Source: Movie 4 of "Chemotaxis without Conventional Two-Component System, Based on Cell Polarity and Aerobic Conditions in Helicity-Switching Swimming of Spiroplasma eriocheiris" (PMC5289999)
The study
S. eriocheiris is a wall-less, helical bacterium without flagella, a pathogen of the Chinese mitten crab. The authors sequence its genome, test how cells respond to chemicals, film their movement by light microscopy, and examine their internal structure by electron microscopy and mass spectrometry.

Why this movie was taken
It belongs to a comparison of cells cultivated with and without oxygen. Here the cells (type strain TDA-040725-5) were cultivated under anaerobic conditions; a companion movie shows cells cultivated aerobically. They were observed in the presence of 0.6% methylcellulose, which makes the medium viscous. Single panel, dark-field microscopy, no fluorescent marker: objects that scatter light appear bright on a black background. No attractant is mentioned in the caption. The stated image width is 13.8 µm; playback is real time, 400 frames, with no printed clock or scale bar and no frame interval given. The match rests on the file number and the dark-field appearance; the aerobic companion has the same stated format.

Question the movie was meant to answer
How do cells cultivated without oxygen move in viscous medium, for comparison with cells cultivated with oxygen?

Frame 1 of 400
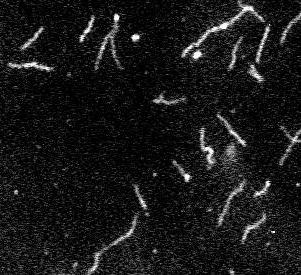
Spiroplasma eriocheiris is a wall-less bacterium whose helical shape comes from inside. In Spiroplasma generally, a ribbon of fibril protein and MreB-family filaments lies under the membrane along the shortest helical path. Cells swim without flagella: part of the body switches helical handedness, and the boundary travels along the cell as a kink. The body rotates around it and pushes against the fluid. Methylcellulose resists that push, and in other spiroplasmas raised viscosity often improves propulsion. Spiroplasmas make ATP mainly by fermenting sugars rather than by respiration, so growth without oxygen need not disable this motor; the movie tests whether it does.

At this moment some twenty cells lie dispersed, mostly single filaments about 1–3 µm long by the stated width. Several are nearly straight, while others bend sharply, including a tightly folded cell near the centre and a long cell with two bends in the lower part of the field. These bends could be swimming kinks or passive flexures; only their travel along the body would tell. Helical turns are barely resolved. The forked and crossed shapes are probably overlapping or attached cells, and the bright end knobs could be swollen poles or adhering particles. Most filaments keep their elongated form, but one frame cannot show whether they are swimming.

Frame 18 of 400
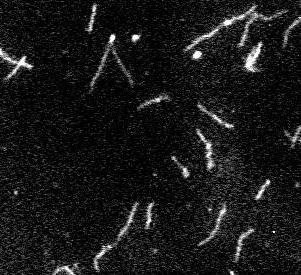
The cells are swimming, so growth without oxygen has not abolished this motor. In one filament right of the field's centre, a bend appears near the pole that becomes the leading end, lies mid-body by frame 7 and reaches the rear by frames 10–11. By frame 12 the cell is nearly straight again, reoriented and shifted forward, ending about 1 µm, or half its length, ahead. The long cell below also advances as its upper bend moves rearward. Front-to-rear travel fits a moving kink driven from inside; the handedness switch itself is unresolved here.

Neighbours go different ways while several bright particles stay put, so bulk flow cannot explain the movement. The tightly folded cell opens out with little net progress, and the knobbed cell beside it hardly moves, perhaps tethered. The forked pair travels with its end knob while its arms open down to it, favouring attachment over chance crossing. Near the upper right, a filament bends and reaches its shorter neighbour; the two then overlap.

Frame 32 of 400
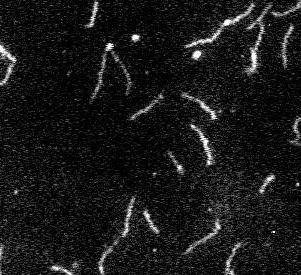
Propulsion repeats in these anaerobically grown cells. The straight filament right of centre bends near its rear, straightens by frame 30, then bends nearer its leading half by frame 32, having moved about 0.9 µm along its axis. A second kink probably started as the first ran off the rear pole. A lower neighbour also advances as its bend shifts from mid-body to the rear.

Bending without progress shows the limits. The long upper-right filament flexes around a bright spot that stays put, probably an attachment or a stuck particle, and hardly advances. A short cell in the lower half mostly reorients; in general, a kink changes body direction as well as thrust.

The forked pair moves arm-tips first, trailing its knob about 0.4 µm, mostly after frame 25, as its arms flex. In the overlapping pair, one filament appears to slide out along the other, though an unfolding hairpin could look similar. The knobbed central cell bends and shifts about 0.3 µm, which weakens my tethering suggestion.

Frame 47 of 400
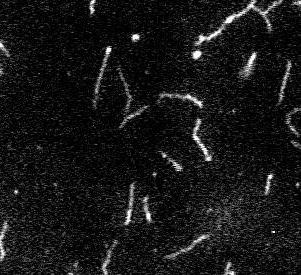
Thrust continues in discrete kink cycles. In the filament above and right of centre, the bend moves rearward from mid-body and leaves by about frame 42. The straightened cell then forms a new bend by frame 45, having advanced roughly 0.7–1 µm. The right-edge filament bends near its trailing pole, straightens, bends again mid-body, and travels about 1.7 µm, nearly its own length. Straight intervals fit a motor that starts each kink afresh, probably by a new handedness switch at the leading pole.

Cells also pull apart. The forked pair separates near frame 42 as one arm swims away tip-first, leaving the knob with its partner, so any attachment was reversible. In the upper-right pair one filament slides clear of a shorter cell that stays put, favouring two cells over a hairpin. The long lower "cell" opens a gap of nearly 1 µm; correcting my earlier reading, it was probably two cells end to end, perhaps unseparated daughters.

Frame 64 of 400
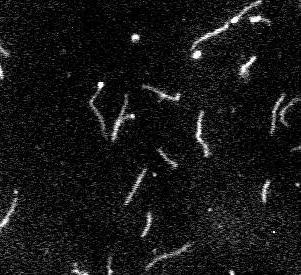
A kink can work like a foothold in the viscous medium. The knobbed filament at upper left, probably the partner left holding the knob, bends near its leading tip by frame 50. Its bend passes toward the knob while staying nearly fixed in space, so the body slides through it and the knob advances about 1.6 µm. Low slip of the counter-rotating helices would explain this, probably aided by methylcellulose gripping the coils, though helix rotation is unresolved.

The end-to-end pair in the lower half swims apart, widening its gap from about 1 to 2.5 µm; the upper cell's bend runs rearward until it straightens at frame 64.

Contacts vary. Two right-edge cells cross around frames 58–61 and clear each other, whereas beside the knobbed cell one filament slides onto a shorter neighbour, making a Y. At the upper right, the apparent hook separates as a short cell, leaving the long filament nearly in place.

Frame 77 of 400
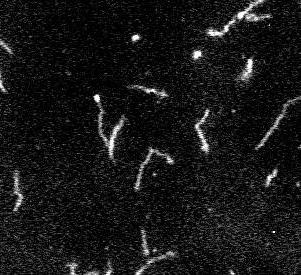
A kink again serves as a foothold. The left-edge cell swims fully into view as its bend passes from near the leading tip into the rear half; the tip advances about 0.9 µm while the bend drifts far less, so the body slides through it with low slip.

Kinks do not all pay equally. Right of centre, one cell loses its rear bend by frame 68, forms another near the opposite pole by frame 71 and passes it toward mid-body, yet gains only about 0.2 µm, perhaps because slip or drag at its bright pole spends the stroke.

The long upper-right filament develops sharp bends in its lower part, pulling that end about 1 µm off a stationary particle while a bright spot on its body shifts about 0.3 µm, which weakens my fixed-attachment idea.

Collisions make false kinks: the inverted V at the centre is two cells meeting tip to tip. In the neighbouring Y, the short arm folds into line with its partner, and they move on together.

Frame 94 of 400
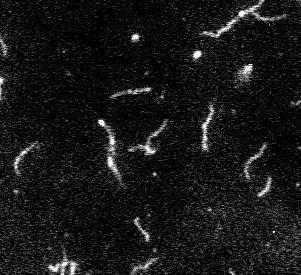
Kink propulsion continues and the cells slip past or away from one another. Above the centre, a filament forms a mid-body bend by frame 83; the bend runs off the rear by frame 91 while its leading tip gains about 0.9 µm. The bend itself drifts only about 0.3 µm backward, again consistent with low slip.

The tip-to-tip pair becomes a cross as the longer cell advances about 1.5 µm past the shorter, supporting two cells, probably touching lightly or at different depths. The right-edge "filament" also divides into two cells swimming apart, as daughters or chance partners.

The knobbed cell moves about 1.1 µm, knob trailing, and slides along the two aligned cells of the former Y until the whole group makes one line by about frame 91.

The left-edge cell swims off a stationary particle that lay beside its earlier kink. That particle may have anchored or obstructed it, weakening it as evidence for a purely fluid foothold.

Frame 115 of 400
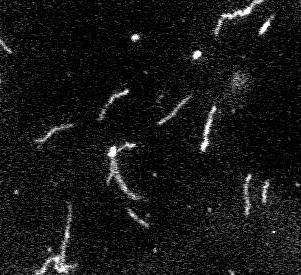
Kink formation and net swimming can separate. Right of centre, the cell with a bright pole carries a bend from its upper half at frame 105 to near that pole by frame 111, then straightens, yet shifts only about 0.1 µm. The internal motor therefore runs while thrust is lost, probably because the pole sticks to the glass or debris.

The longer cell of the central cross swims free. Its bend stays nearly fixed in space during frames 101–111 while the leading tip gains about 0.5 µm. No particle touches that bend, strengthening the fluid-foothold reading. The left-hand swimmer advances about 1.8 µm over repeated kinks.

Contacts form and loosen. The knobbed cell moves another 1.4 µm, knob trailing, but its aligned pair forks again, so alignment was not lasting; the short cross-partner slides against it. At lower left, a filament extends about 2 µm from a cluster with its rear still overlapping, probably swimming out.

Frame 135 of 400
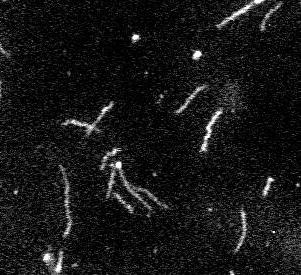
Cells are pulling free of their clusters under their own power. The long filament at lower left advances about 1.7 µm, and from frame 128 its bend passes into the rear half as it clears the cluster; a gap opens behind it by frame 132. Another cluster member folds into a compact spot, probably coiled or seen end-on.

The central bundle splays apart too. One filament slides about 1 µm beyond the knobbed cell, the hooked cell separates above the knob by frame 132, and the knob itself trails only about 0.6 µm. These contacts are therefore weak or merely overlaps, easily broken by kink thrust.

The left-hand swimmer and its neighbour converge, make a V around frame 128, then cross: another false kink. At lower right, one cell swims about 1.6 µm while its short companion hooks and straightens almost in place. The cell with the bright pole keeps that pole fixed, strengthening the tethering reading. One of its bends starts beside the bright pole at frame 116 and runs away from it to mid-body by frame 126, opposite to its previous bend, so this cell can probably launch kinks at either end.

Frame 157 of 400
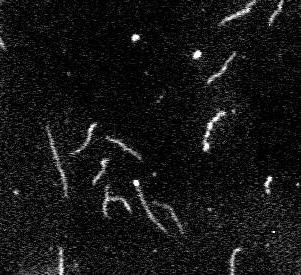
The kink motor is still driving sustained swimming, and the long left-hand filament shows the foothold clearly. Its bend stays within about 0.3 µm of one place during frames 139–146, with no particle touching it, while the leading tip gains about 0.6 µm. A second bend of the opposite sense forms near the leading tip at frame 142 and passes to mid-body by 150, drifting about 0.6 µm, so one free cell carries two kinks that grip unequally. The body straightens by frame 157, about 1.9 µm ahead overall. The upper-central swimmer also advances about 2 µm as bends pass toward its rear and clear by frame 150.

Thrust keeps breaking contacts. The crossed pair slides through a hooked, forked shape and parts by frame 150. The knobbed cell moves about 1.1 µm, knob trailing, leaving behind two slower cells that meet in a new fork. Such contacts look incidental or weakly adhesive.

The bright-pole cell curves strongly by frame 157 yet shifts its pole only about 0.2 µm, still suggesting a tether. At lower left, the compact spot opens briefly into a short bent form, favouring a folded cell, then fades, probably by leaving focus.

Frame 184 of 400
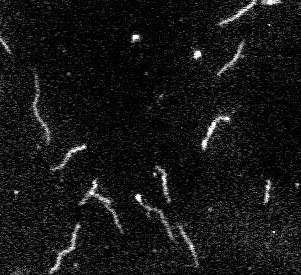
Kinks still convert into steady forward travel, and the long left-hand filament gains the most, about 2.5 µm. Straight at first, it forms a bend by frame 161 that stays near one place until about frame 171 while the leading tip moves on about 1 µm. A neighbour touches near that bend from frame 166, so this foothold may not be purely fluid. The neighbour crosses behind it and both are clear by frame 184.

The other cell of the parted pair advances about 2.3 µm and veers. Its leading tip reaches a small stationary particle at frame 164, where it hooks. That bend passes back along the body, the cell slides by and straightens by frame 175, and a new bend then runs from its leading half to the rear by frame 184. Successive kinks probably both propel and steer it, and the particle may have helped turn it.

In the fork, the two cells slide past each other in opposite directions until they lie nearly end to end, and a short third cell swims onto the junction. Contacts thus reshuffle rather than lock. The bright-pole cell keeps bending around an almost fixed pole, still consistent with tethering.

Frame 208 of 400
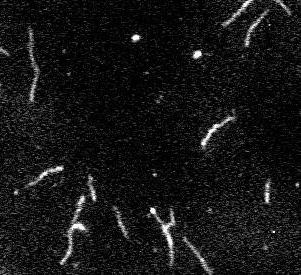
The anaerobically grown cells keep swimming by repeated kinks, though the kink's grip varies. The long left-hand filament straightens by frame 192, then gains most of its roughly 2 µm advance as new bends form. One bend drifts about 0.5 µm rearward during frames 196–204 while the leading tip gains a similar distance, so slip is higher here than in the near-stationary bends before. Its next bend almost holds its place as the tip advances.

The upper-right swimmer travels about 1.8 µm as bends leave its rear and new ones form, whereas the short right-hand cell bends and straightens in place, perhaps held or too short to gain purchase. The bright-pole cell keeps flexing around its pole.

The end-to-end group resolves into three cells by frame 200, supporting the earlier count. One slides down to a neighbour whose tip has folded sideways, making a false branch. The cell above the knobbed filament swims about 2 µm onto it, forming another Y; the knob still trails, moving about 0.9 µm.

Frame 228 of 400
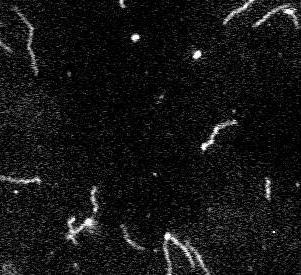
Kinks keep being launched in these cells, and the bright-pole cell shows that they can overlap and run either way. While a hook persists near its free end, a bend runs down to the bright pole by about frame 224. At frame 225 a new corner lies in the pole half; by frame 228 it has shifted about 0.5 µm toward the free end, with an opposite bend beside the pole, making a Z. The pole barely shifts, so the motor cycles while the tether cancels thrust.

Free swimmers progress. The long left-hand filament gains about 1.2 µm, nearly straight by frame 221, then doubly bent. The cell below it moves a similar distance past a stationary particle as its bend runs off the rear.

At lower left, the false branch is the leading part of a bent cell: its trailing leg shortens as the branch lengthens to about 1.2 µm, so the body slides around its kink. The short cell overlapping that leg slides down along it, while the upper cell closes in. The knobbed filament's companion slides along it, turning the Y into an inverted V, as the knob trails about 1.3 µm.

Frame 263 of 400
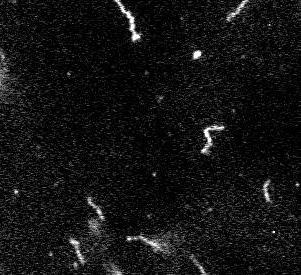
Sustained kink swimming is now carrying cells out of view rather than stopping them. The long left-hand filament withdraws upward at least 2.6 µm, its bend near the trailing end at frame 245 straightening by frame 251. The knobbed cell leaves below after at least 1.6 µm, knob still trailing; its companion separates by frame 234, so that contact did not hold.

At lower left, the bent cell finishes sliding around its kink, and its tail parts by frame 234 from the short cell that had overlapped it. The "branch" was thus one bent cell with a neighbour passing along it. The upper cell swims onto this bent cell, which shortens and blurs to a haze by frame 263, probably swimming out of focus, while the upper cell remains sharp and free.

A filament entering from the top advances about 1.4 µm until its tip meets a stationary particle, without visibly displacing it. The bright-pole cell repeatedly straightens and re-forms bends, ending in a tighter Z, with its pole shifted only about 0.2 µm; tethering still fits.

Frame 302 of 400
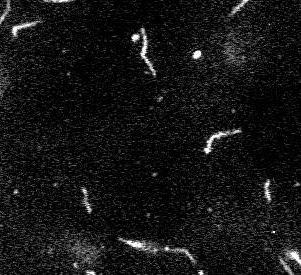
Kink swimming persists, and one cell now reverses without turning round. The short filament at lower left moves about 1 µm upward by frame 280, bent near its lower, trailing end. It then backs up about 0.7 µm by frame 295. A small hook shows at its lower pole at frame 284, and a curve near its upper end by frames 290–298. Nearby particles stay put, so flow is unlikely; kinks have probably started from the opposite pole, though handedness is unresolved. Other S. eriocheiris cells are known to reverse by reversing kink travel (PMC8432965).

The upper filament is not stopped by the particle it met. It slides alongside, its leading tip gaining about 1.8 µm, with its rear still beside the particle at frame 302 and the particle undisplaced. In the hazy group at the bottom, a bent filament slides out about 1.2 µm after frame 276, leaving the cells nearly end to end, so this contact too is weak.

At the upper left, a cell comes into focus, straightens and swims in about 1.3 µm, ending bent near its rear. The bright-pole cell loses its lower bend by frame 269, and a later one nears the pole by frame 302; the pole stays within about 0.2 µm, so tethering still fits.

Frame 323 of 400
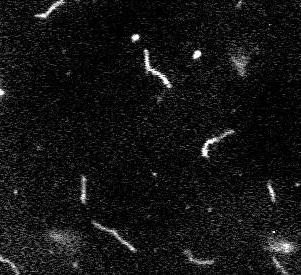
Kink cycles keep producing thrust, and the lower cell gives another strong case of a fluid foothold. Its bend shifts only about 0.3 µm during frames 313–319, with no particle visible there, while the leading tip gains about 0.6 µm. By frame 323 the rear has straightened and a new bend lies nearer the front. The cell has gained about 1.4 µm and left the haze for sharper focus, while its former end-to-end neighbour moves off the other way.

The short lower-left cell switches direction again, moving about 0.5 µm back upward, mostly by frame 316, with bends near its trailing pole at frames 309 and 316. Its motor polarity is therefore probably reversible.

The upper filament's hooked rear catches on its particle by frame 309, then slips free, and a new mid-body bend forms. The short right-hand cell gains little, and the bright-pole cell remains nearly anchored as it flexes.

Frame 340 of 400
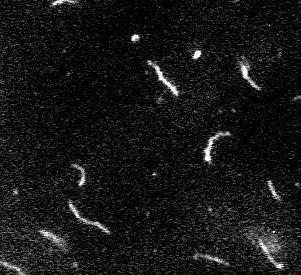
These anaerobically grown cells swim in depth as well as in the focal plane. At the upper right a cell rises out of haze lower end first: its tip sharpens, then moves about 1 µm as more of the body comes into focus, bent mid-length by frame 340. A hazy cell at lower left sharpens the same way, and a lower-right filament swims in past the bottom edge by about 1.1 µm.

The bright-pole cell gives a clean kink cycle. A hook forms near its free end at frame 329, becomes a sharp bend nearer the pole at 334, almost reaches the pole at 337, and a new curve starts by 340. The pole shifts only about 0.3 µm, so the motor fires steadily against its probable tether.

The long lower cell advances about 1.4 µm through repeated bends. The short cell above it keeps its switched direction, gaining about 0.7 µm, and now hooks at its leading pole, where a new kink is expected; this supports reversible polarity.

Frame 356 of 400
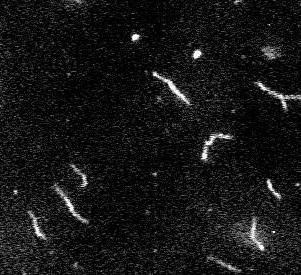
Another free-swimming cell carries two kinks at once, so overlapping kinks are a common state of the motor and not peculiar to the tethered cell. The upper-right filament, fully in focus by frame 343, takes an S shape at frames 345–348 and is almost straight by 353. Its leading tip advances about 1.5 µm and meets a cell entering from the right edge; the final Y is their contact, not a branch.

The long lower-left filament gains about 1 µm as one bend leaves its rear and another forms. Its hazy neighbour sharpens along its whole length and swims up about 1 µm, supporting swimming in depth. The lower-right filament advances while looking straight until frame 351; its kinks may be bending along the line of sight.

The short lower-left cell stalls. Its leading hook gives way to a mid-body bend by frame 348, then a bend near the other pole by 356: front-to-rear bending still fits its switched polarity, but the stroke yields almost no advance. The bright-pole cell sends a bend toward its pole by frame 350; that bend then shifts back toward the free end as another forms beside the pole, making a Z at frame 353 with little displacement.

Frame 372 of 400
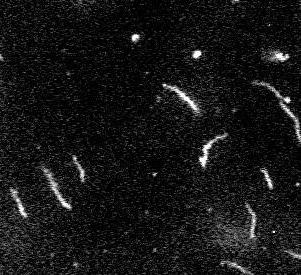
These anaerobically grown cells still swim by kinks, and the right-edge Y turns out to be two cells sliding past each other in opposite directions. The filament that arrived from the upper left continues through the junction as the lower leg, which lengthens from about 0.6 to beyond 2 µm while its rear shortens. From frame 362 the dimmer tip of the cell from the right edge emerges at the upper left; its own rear, carrying a bright end, is drawn into the junction by frame 372. The junction shifts only about 0.3 µm and both bodies bend there, so each may be sliding around its own kink, perhaps with its neighbour as part of the foothold.

At lower left, the long filament advances about 1 µm, straightening by frame 359 before a new bend forms in its rear half. The stalled short cell straightens briefly at frame 364, hooks again at its rear and gains about 0.4 µm. Its outer neighbour turns sharply, bends onto a stationary particle, then straightens with its tip there.

The short right-hand cell now gains about 0.5 µm. The bright-pole cell unfolds and rebends with its pole shifting about 0.3 µm.

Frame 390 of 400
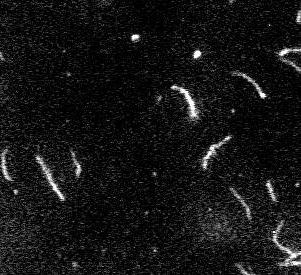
These anaerobically grown cells are still swimming by kinks as the movie nears its end, and the right-edge contact opens cleanly. Its two cells part by frame 375: one swims out, while the other swims free with its bright end trailing. The freed cell forms a bend near its front by frame 381. By frame 387 the bend lies close to the bright trailing end, having drifted about 0.5 µm rearward while the leading tip gains about as much. No particle touches it, so this kink slips through the medium more than the near-stationary ones seen before, yet still propels the cell.

The outer lower-left cell slides about 1.8 µm past its particle, which stays put, so that contact was not a lasting anchor. The short right-hand cell bends sharply at frames 384–386 and moves back about 0.6 µm without turning, ending almost exactly where it lay before its last advance. Either its kinks switched polarity or a slack attachment drew it back. The bright-pole cell bends sharply, then unbends with its pole nearly fixed, still consistent with tethering.

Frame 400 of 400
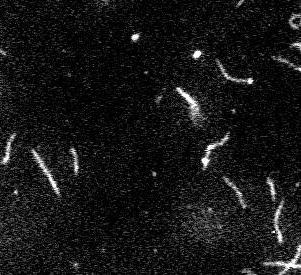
The anaerobically grown cells are still swimming by kinks when the movie ends. At lower right, a bend runs to one cell's rear and is almost gone by frame 397; the straightened cell frees itself from the corner group, its leading tip about 0.8 µm ahead. The upper-right cell trailing its bright end also gains about 0.9 µm: its old bend leaves at the rear by frame 397, and a new one near the front follows by 398, probably a fresh handedness switch at the leading pole.

At the right edge, an apparent hook parts by frame 393 into two ends moving opposite ways, so it was two cells touching. Above it, a cell already curled into a ring about 0.6 µm across enters the field, showing how sharply a wall-less body can curve, unless it is a coil seen end-on. The bright-pole cell re-forms a Z almost in place, still consistent with tethering.

Motility therefore lasts throughout this recording after growth without oxygen. Whether it equals aerobic swimming needs the companion movie, and the underlying helicity switch was never resolved here.

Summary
In *Spiroplasma* generally, an internal fibril/MreB ribbon sets the helical shape. Cells swim when a handedness switch travels along the body as a kink, making the body rotate against the fluid (PMC8432965). Here bends repeatedly form near the leading pole, run rearward and leave. One cell shows this by frames 4–12, and others do so up to frames 397–398. Free cells advance roughly 0.5–1 µm per bend while nearby particles stay put, so flow does not explain the movement. Some bends stay almost fixed in space as the body slides through them (frames 101–111, 139–146, 313–319), although others slip about as far back as the tip gains (196–204, 381–387). Successive bends also reorient cells, and some swim into or out of focus (frames 323–340). Contacts usually loosen: the forked pair parts near frame 42, the crossed pair by frame 150, and two cells slide past each other at frames 356–375. One cell with a bright pole keeps bending with little net travel, probably because it is tethered; its bends run both toward and away from that pole. Helical turns and the handedness switch itself are not resolved.

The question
Cells cultivated without oxygen swim actively in 0.6% methylcellulose, mostly by front-to-rear kinks, and they are still doing so when the movie ends. Frames 1–18 first show a bend travelling with forward movement; frames 139–157, 313–323 and 390–400 repeat it. The movie answers clearly how these cells move, at the level of body bending. It answers the comparison only partly. The aerobic companion movie shows the same kind of stroke: at its frames 203–221 a bend stays nearly in place while the cell's trailing pole is drawn up about 1 µm. Many of its cells lie in clumps, so too few can be followed alone to compare speed, kink frequency or the fraction swimming. The caption specifies anaerobic cultivation, not anoxia during filming, so oxygen may have been present under the microscope. Continued swimming therefore does not by itself prove that the motor runs without oxygen.

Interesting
1. The bright-pole cell keeps cycling bends although its pole drifts only about 0.7 µm between frames 77 and 400. Some bends run toward the pole (frames 329–337) and others away from it (116–126, 225–228). The motor may run regardless of whether the cell advances, and in either direction. I am confident of the bending, moderately of the tether. Holding cells in an optical trap and comparing kink rates and directions under different loads would test this.

2. A short lower-left cell reverses without turning round (frames 280–295), then switches back (by 316). Reversal of kink travel is known in this genus, whose cells normally lead with a tapered pole (PMC8432965); this cell suggests it also occurs after anaerobic growth. A short right-hand cell also moves out and back (356–390), but a slack attachment could explain that. Confidence is moderate, because kink origins are poorly resolved. Faster imaging that resolves handedness, with the tapered pole labelled, would test it.

3. Slip differs between bends, and two bends, often of opposite sense, can coexist on one free cell (frames 142–149, 201–207, 345–348). In other spiroplasmas kinks come in pairs, the second restoring the first handedness (PMC6244147); these could be such pairs. Kink spacing and the local grip of the medium may together set speed. The coexistence is fairly certain, the link to speed speculative. Tracking kinks with tracer beads across methylcellulose concentrations would test it.

